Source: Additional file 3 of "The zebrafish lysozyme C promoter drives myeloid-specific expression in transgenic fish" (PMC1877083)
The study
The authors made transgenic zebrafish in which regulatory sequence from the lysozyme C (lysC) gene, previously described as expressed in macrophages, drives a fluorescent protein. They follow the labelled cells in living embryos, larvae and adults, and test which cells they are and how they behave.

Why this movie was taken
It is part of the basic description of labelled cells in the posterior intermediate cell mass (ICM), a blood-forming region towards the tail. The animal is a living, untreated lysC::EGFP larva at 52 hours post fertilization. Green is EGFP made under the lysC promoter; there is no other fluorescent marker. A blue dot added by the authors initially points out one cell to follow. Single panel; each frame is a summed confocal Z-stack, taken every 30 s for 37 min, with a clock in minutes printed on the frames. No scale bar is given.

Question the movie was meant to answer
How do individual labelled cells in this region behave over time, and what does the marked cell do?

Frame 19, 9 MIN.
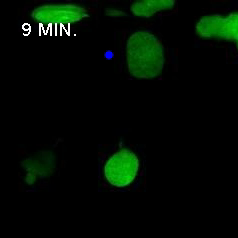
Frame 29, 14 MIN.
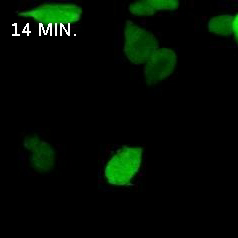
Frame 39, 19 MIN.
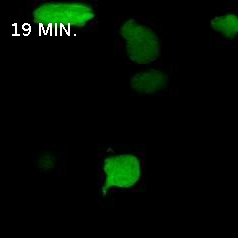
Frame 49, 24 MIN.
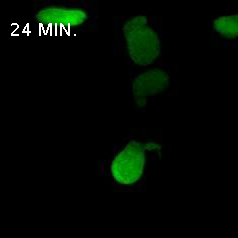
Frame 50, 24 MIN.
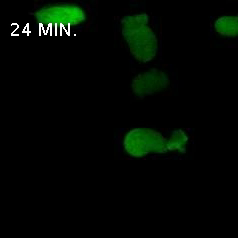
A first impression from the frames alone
Labelled pieces keep appearing on one straight line beyond the spindle cell, as if in a shared narrow track. Seen: the spindle cell keeps almost the same place and axis. Slender or beaded signal recurs on the extension of that axis: a thin cell at 6-9 min, a faint streak at 16 min, a compact spot at 17-18 min, another spot at 27 min, and a beaded streak at 31-33 min. The spindle site itself empties and is refilled along the same axis. Inference: this looks less like random depth changes in one cell and more like a fixed linear structure (capillary, sinus wall, fibre or tissue cleft) that shapes and guides labelled cells or their processes. The earlier notes treated these appearances separately. No vessel or matrix is labelled, and all pieces could belong to one long cell lying partly out of depth.

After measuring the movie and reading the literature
Blood cells reappear along one tissue line
In one fish larva's blood-forming tail tissue, glowing immune cells or parts of them appeared four times in line with one elongated cell, perhaps because these cells stretch in narrow lengthwise gaps between blood vessels, a setting the authors had already described.

The test that matters most could not be made. This movie has no vessel label, no separate depth planes and no way to tell one labelled cell from another. What guides the cells, if anything, is untested.

The tail blood-forming tissue of a young zebrafish is a mesh of veins with blood cells in the spaces between. Near the top edge of this movie lies one bright spindle-shaped cell. Beyond its right end, labelled pieces appear in four episodes, and all four lie near its long axis. Up to frame 69 the gap is occupied in 28 frames, 26 of them on the line; five of those are just the spindle's tip. The sector along the axis is bright in 29 of 66 frames, while sectors below are almost empty. Drift and repeated frames do not explain it.

Several results limit this. The top edge lies just above the axis, so four of twelve directions have no room. The left end is nearly empty, so a line through both sides is not shown. The upper daughter cell enters obliquely at the end. The 16-min streak is near zero, and a similar test on another cell was uninformative.

What the pieces are is open. They are joined to the spindle in 5 of 21 episode frames and not joined in 16. The spindle dims before it shrinks, as if leaving the imaged depth, so a single long cell partly out of view remains possible.

Of the other movies, S7 labels vessels. In 14 sampled frames, 47 of 84 elongated objects in the vessel band lie within 15 degrees of horizontal, against 7 of 48 in the fin. The same cells recur between frames and the larva was wounded, so this supports a lengthwise tendency but not a track; 37 of 84 are not aligned. S4 has one sliver by a vessel.

The source paper gives the setting: most labelled cells lie between vessels, a few crawl on vessel walls, and Figure 1G shows a cord of cells. Figure 4 and Additional files 2 and 6 show rows of cells too. It does not report recurrence over time. The nearest later paper I opened shows leukocytes using outer vessel surfaces after injury.

I put lengthwise stretching in a tissue space at about 50%, a single unguided cell at 30%, and a track shared by different cells at 10%. The alignment in this one place is confirmed, the cause is not, and interest is low.

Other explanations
1. One elongated cell extending along its own axis, partly out of depth, with no external guide: about 30%. For: joined in 5 of 21 episode frames; tips in frames 20, 28, 29, 39-43; mainly one side. Against: 16 of 21 frames not joined; a body about 37 px long appears at once in frame 12; the frame 62-66 streak persists while the spindle site is largely empty. Out-of-depth connection could still explain these.
2. Cells inside a capillary: about 10%. For: the paper reports a small intravascular subset; S4 sliver. Against: the paper says cells are largely excluded from the plexus; no steady one-way transit in the kymograph.
3. Upper daughter's processes: likely for part of frames 64-69 and for 71-76 (right-hand contact in 64-66, 68-69, 71-76); cannot explain frames 12-57. As the whole explanation, under 2%.
4. Unrelated cells lined up by chance or by the crop: about 10%. The narrow band and only four episodes make this harder to dismiss than I first wrote; emptiness below the spindle speaks against it, though labelled cells may simply not be there.
5. Compression, drift or repeated frames: not the main cause.

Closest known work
Nearest: PMC1877083 (source; passages and figures opened). Same tissue and similar static layout. Left as new: only that pieces appeared 4 times on one cell's axis in 37 min.
PMC7604347 (passages opened): after injury, zebrafish neutrophils and macrophages leave the CHT and crawl along abluminal vessel surfaces as highways. Same: leukocytes using linear vessel surfaces. Differs: injury, vessels visualised, larger scale.
PMC9977867 (passages opened): stromal cells throughout the CHT; a possible scaffold, no myeloid tracking.
PMC10706262 (passages opened): caudal vein plexus meshes and pillars; geometry only.
PMC6422921 (passages opened): CHT niche review; general.
PMC12889812 and PMC12140350 (search abstracts only): leukocytes open paths in tissue; related idea, different setting.
The original CHT paper (source reference 21) was not found in the search.

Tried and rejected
Axial scatter of protrusions, lower round cell (R 0.35, n = 42 frames) against spindle (R 0.96, n = 36): rejected, since the spindle window was 24 px high and forces near-horizontal angles.
Sector test on other cells as a control: lower round cell had almost no signal beyond 32 px (at most 1 of 46 frames per sector), so it is uninformative; the left faint cell's ring held signal in 7 of 12 sectors, strongest at upper left, but with passing cells included. This shows the measure can detect several directions, not that the spindle is guided.
S4 sliver 100% on dilated fli1 mask (background 24%): one event at the image edge, and red may bleed into the mask; analogue only.
Conveyor-like flow along the line: not found.
Brightness transfer from spindle to spot at frames 56-57: no, spot sum 4,875 is far below the loss.

